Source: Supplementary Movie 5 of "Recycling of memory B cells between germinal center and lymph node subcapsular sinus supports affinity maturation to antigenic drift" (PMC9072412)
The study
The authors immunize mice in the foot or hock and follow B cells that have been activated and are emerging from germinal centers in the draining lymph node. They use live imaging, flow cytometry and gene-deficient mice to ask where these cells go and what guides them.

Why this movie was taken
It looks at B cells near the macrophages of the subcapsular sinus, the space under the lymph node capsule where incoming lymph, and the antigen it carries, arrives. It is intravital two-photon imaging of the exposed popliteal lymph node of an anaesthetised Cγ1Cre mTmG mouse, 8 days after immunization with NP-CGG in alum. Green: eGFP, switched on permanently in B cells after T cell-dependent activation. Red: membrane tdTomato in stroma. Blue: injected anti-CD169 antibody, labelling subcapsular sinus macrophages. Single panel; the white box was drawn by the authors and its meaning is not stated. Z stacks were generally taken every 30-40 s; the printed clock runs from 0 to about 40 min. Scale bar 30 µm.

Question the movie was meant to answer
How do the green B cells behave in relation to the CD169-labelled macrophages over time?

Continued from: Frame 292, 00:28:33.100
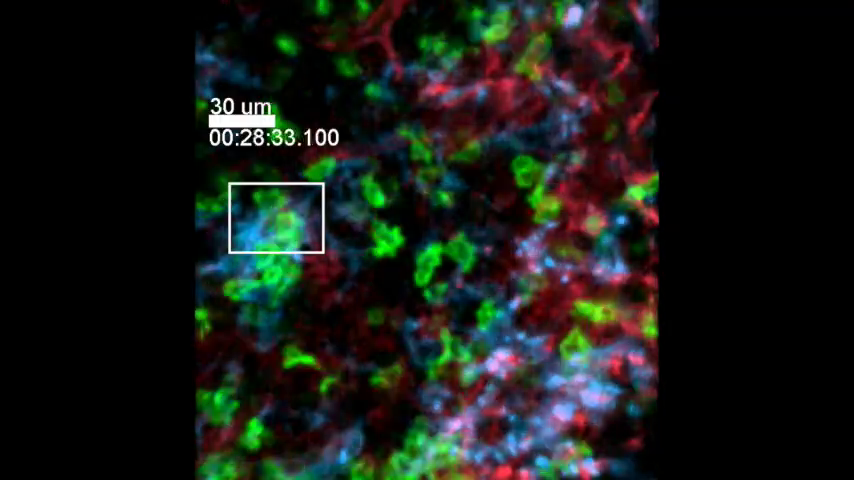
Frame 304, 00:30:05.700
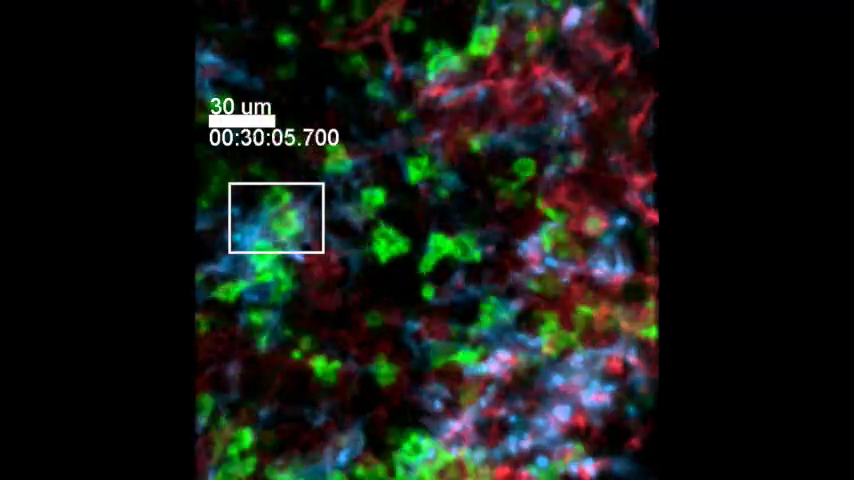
The boxed macrophage site keeps its B cells past 30 minutes while the group just below it thins. Inside, the two eGFP profiles shift only about 3-4 µm on their CD169-positive strands, but the bright outlines below break into smaller patches spread along them. That suggests looser attachment there than in the box, with some cells creeping off or sinking from the imaged depth.

Toward the capsule-side stroma, a B cell pulls away from a round, stationary neighbour: a thin bridge stretches between them, then its body shifts roughly 15 µm and overlaps a CD169-positive patch, its tail still trailing. This is the clearest recent sign of a traveller reaching macrophages.

In the middle, an elongated B cell touches its neighbour, then moves its bulk toward it, leaving its tail behind. The lower crawler's wedge shrinks to fragments ahead in its direction of travel, as if it were sinking out of depth. The B cell body that fills in meanwhile lies about 12 µm behind the wedge, where a small separate profile already sat, so a different cell has probably risen or crawled into view.

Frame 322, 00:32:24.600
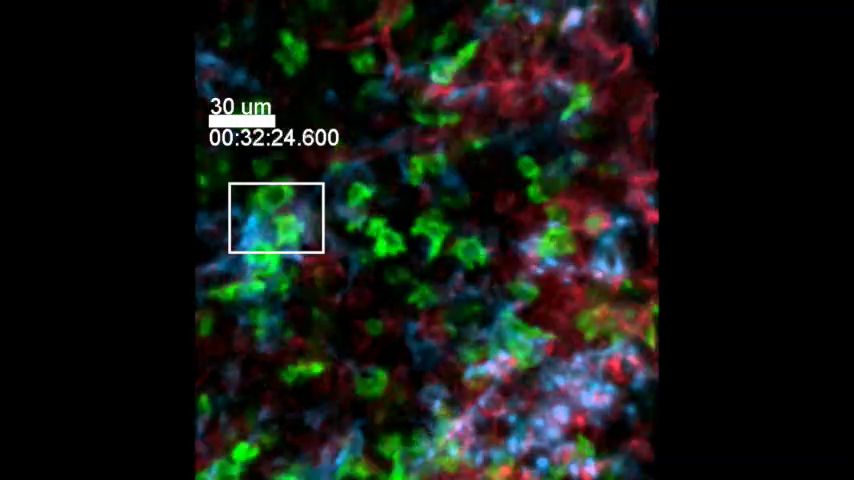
A B cell that reached the macrophages in the last interval now settles there, and a second one arrives, so macrophage sites are gaining B cells. Near the capsule, the trailing B cell draws in its tail and becomes a compact body over its CD169-positive patch, as if crawling gave way to holding on.

Closer to the main cluster, a B cell crawls about 15 µm out of stroma in just over two minutes. It spreads across CD169-positive material with a pointed process trailing toward the stroma. An eGFP-positive neighbour already there becomes patchy and fades, through departure or a depth shift.

The boxed B cells persist past 32 minutes. One shows as a rim and the other becomes angular, each shifting only about 4 µm. The group below still covers its strands, so my suggestion of looser attachment there is weakened.

In the middle, the touching B cells stay together for at least 90 seconds, then separate. Contacts between B cells therefore remain briefer than the boxed macrophage contact.

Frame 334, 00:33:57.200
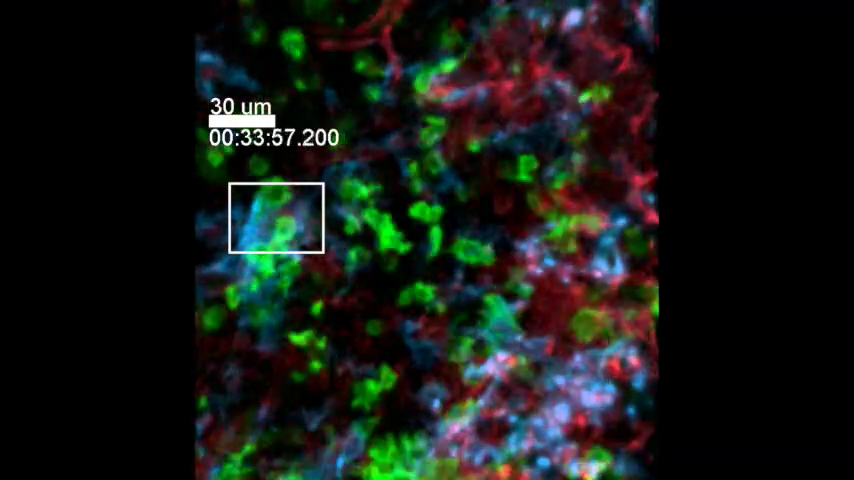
The activated B cells keep trading places on the macrophages, and arriving does not guarantee staying. Near the capsule, the compact B cell I described as settling now loses its rounded form: its eGFP signal stretches about 10 µm off the CD169-positive patch, back toward its former neighbour in the stroma. That contact therefore lasted only a few minutes, although signals overlapping in depth could blur the two cells.

The boxed B cells remain at their strands, almost 34 minutes in, and here a macrophage moves too: a bright CD169-positive tip advances about 6 µm in 93 seconds toward the B cell at the edge of the site. It is probably an extending process, though a fragment carried by a B cell could look similar.

By the main cluster, the arriving B cell withdraws its stroma-side process within 46 seconds and narrows over CD169-positive material, consistent with rear release after it reached the macrophages.

In the middle, a B cell moves its bulk about 10 µm away from a tail lying along a thin CD169-positive strand. The joining waist thins until the two look separate, probably because the rear still adheres there. At the tissue's lower edge, the B cell mass already crowded there broadens by about a third within 46 seconds, through more cells crawling in or rising into the imaged depth, then partly shrinks back.

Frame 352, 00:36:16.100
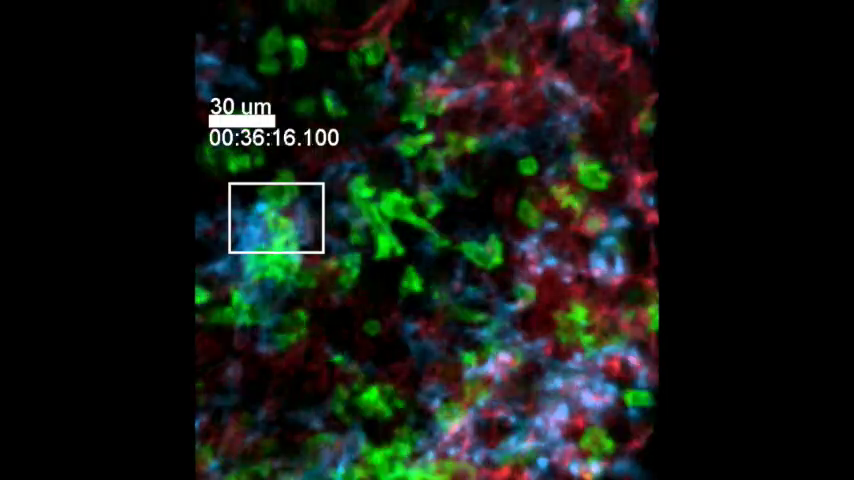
The activated B cells in the middle keep a long rear anchored while their fronts explore, and the boxed cells still hold their CD169-positive strands past 36 minutes. The moving B cell and tail that I thought looked separate are one cell: within 46 seconds they show again as a continuous arch whose front meets a neighbour. Its body then advances about 13 µm in total while the tail stretches beyond 20 µm, its far end staying near a thin macrophage strand and another B cell. The rear probably grips there, as the front keeps pulling. The contacted neighbour lengthens alongside it, and the two remain close.

By the main cluster, the recently arrived B cell fades from its CD169-positive patch within 46 seconds, while macrophage signal persists. This arrival was therefore also brief, although the cell may have sunk out of depth. Below the middle group, a B cell hooks, branches, then compacts about 7 µm away, as expected when competing protrusions collapse.

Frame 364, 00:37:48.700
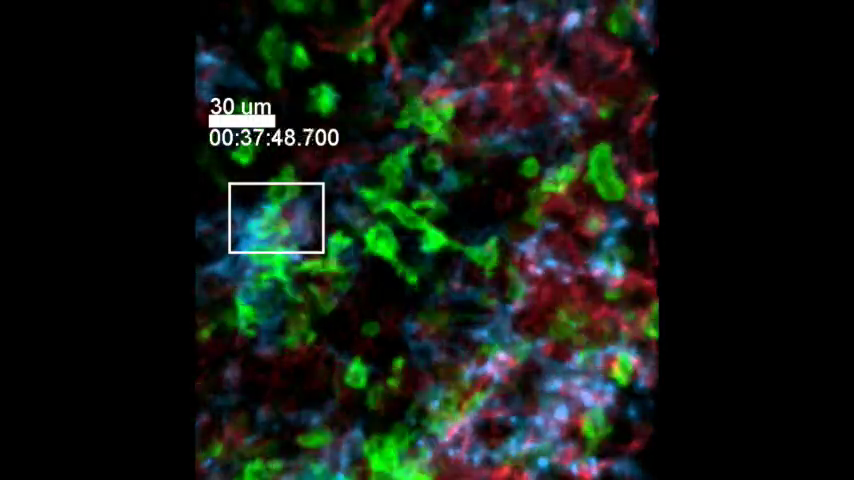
An activated B cell in the middle appears to reverse direction, so the long process I read as a gripping rear probably served as a new front. Within 46 seconds the arched cell thins at its former front and thickens at the far end. By 37:48 its bulk lies roughly 20 µm back along that process, against the B cell beside the thin macrophage strand. Such a switch fits protrusion and contraction swapping ends, though a second cell moving in could look similar. Its former neighbour peels away, compacts and now trails a process onto a small B cell, ending that contact.

The boxed site remains occupied almost 38 minutes in, but its cells are shifting. The B cell at its edge holds as a rim, while the one over the strands dwindles in place as a larger eGFP profile fills about 10 µm along them. One cell may be moving its body, or another may be taking over. From just beside the box, another B cell rounds up and shifts about 10 µm toward its edge, so the site may still be gaining visitors.

At the edge of the main cluster, a compact B cell apparently crawls about 15 µm to lie among macrophages, roughly 10 µm/min. Nearby, a lobed eGFP mass in stroma fades, through dispersal or depth shift.

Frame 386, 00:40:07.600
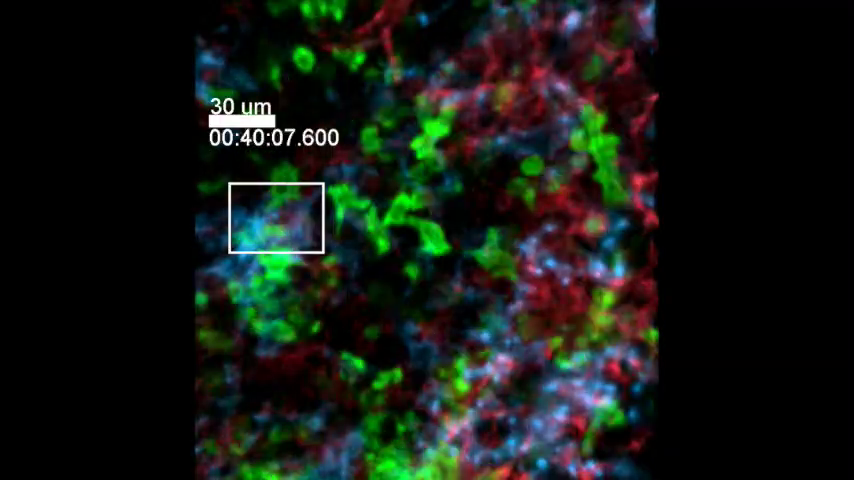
The activated B cells end the movie much as they began it: some are held at macrophage sites while others crawl past. At just over 40 minutes, eGFP-positive B cell profiles still occupy the boxed site. One is dimmer and uneven over the CD169-positive strands, where continuous identity can no longer be assured; the other keeps its rim at the site's edge, beyond the densest CD169 signal. Shared occupancy lasting this long best fits adhesion or repeated probing, perhaps with cells replacing one another, and confinement and depth overlap are not excluded.

The B cell beside the box was not a recruit, as I suggested. It crawls roughly 20 µm along the box edge at about 8 µm/min, its thin tail trailing, without joining the residents. Just below the box, a B cell loses a long process between 39:21 and 40:07 and compacts over the strands, probably by retraction.

In the middle, the bridge to the B cell beside the thin macrophage strand disappears within 46 seconds, while the main body stays. It later shows a long process the opposite way, touching neighbours in a new chain. Against the stroma, a small B cell lines up with an elongated one, making a file about 40 µm long. Contacts between B cells thus form and break within minutes, whereas the boxed site remains occupied.

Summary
In the outer popliteal node, B cells with a history of T cell-dependent activation mingle with CD169-labelled macrophages. In other work, these macrophages capture lymph-borne antigen and display it on processes reaching into the follicle (PMC3365896), and memory B cells slow down near them (PMC6105623). Here the macrophages serve as a slowly changing scaffold, while B cells stretch, branch, round up and retract their rears, some crawling at about 6-10 µm/min.

A B cell comes into view at the boxed CD169-positive strands by 1:32, creeps about 18 µm along them in 12 minutes, then stays within a few micrometres until a neighbour joins it by 22:22. The two draw apart by 28:33, one settling at the edge of the dense CD169 signal. eGFP-positive profiles remain through 40:07, though after about 37 minutes I cannot say they are the same cells. B cells also become denser just below the box and, from about 26 minutes, at the main cluster's lower edge. Nearer the capsule, one B cell holds a macrophage tip for about 14 minutes (7:43-21:36) and then disappears, while later arrivals (30:05-36:16) leave or fade within minutes. B cells also touch one another and separate, usually within minutes. Shifting depth probably explains some appearances and losses.

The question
The movie answers this partly. Activated B cells lie against CD169-positive macrophages, reshape there and are either retained or pass on. The best evidence for retention is the boxed site: one cell crawls there at only 1.5 µm/min and then nearly stops, and the site stays occupied for almost 40 minutes. The same field, followed longer in the paper's Supplementary Movie 7, still has B cells around this macrophage after an hour. Arrivals that stay briefly (30:05-36:16) and a cell crawling along the box edge (37:48-40:07) show that proximity does not always arrest cells.

The movie does not show that macrophages cause the pausing. Away from dense CD169 signal, a bright B cell shifts less than 5 µm in 18 minutes, and a small round one among stroma creeps only about 13 µm, corrected for drift, between 1:32 and 39:21. Nor can the movie show adhesion, antigen transfer or entry into the sinus.

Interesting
CD169 signal at the boxed site nearly doubles, while the main cluster's falls by about 40%. In the cluster, tdTomato falls almost as much, so depth change or bleaching is likely there and macrophage retraction need not be invoked. The opposite change at the box suggests macrophage processes gathering around B cells, and a bright tip does advance there (31:38-33:57). Confidence is moderate for the rise, low for its cause; a macrophage-expressed reporter, imaged in three dimensions with and without immunization, would test it.

A large patch beside that cluster combines eGFP and tdTomato signal (0:00-30:05). Single ring-shaped B cells appear at its edge, and one loses most of its tdTomato signal as it crawls out of the stroma (30:05-33:10). This favours B cells crowded within stroma over another Cre-expressing cell type or tdTomato retained after recombination, though the early, unresolved patch could still include those. Staining sections for B cell, stromal and myeloid markers would distinguish them.

Activated B cells form chains and break them, and one apparently reverses direction between 36:16 and 37:48. They may share a stromal or macrophage path or adhere to each other. Confidence is moderate for brief contacts, low for reversal. Sparse multicolour labelling with faster imaging, plus integrin blockade, would separate these possibilities.

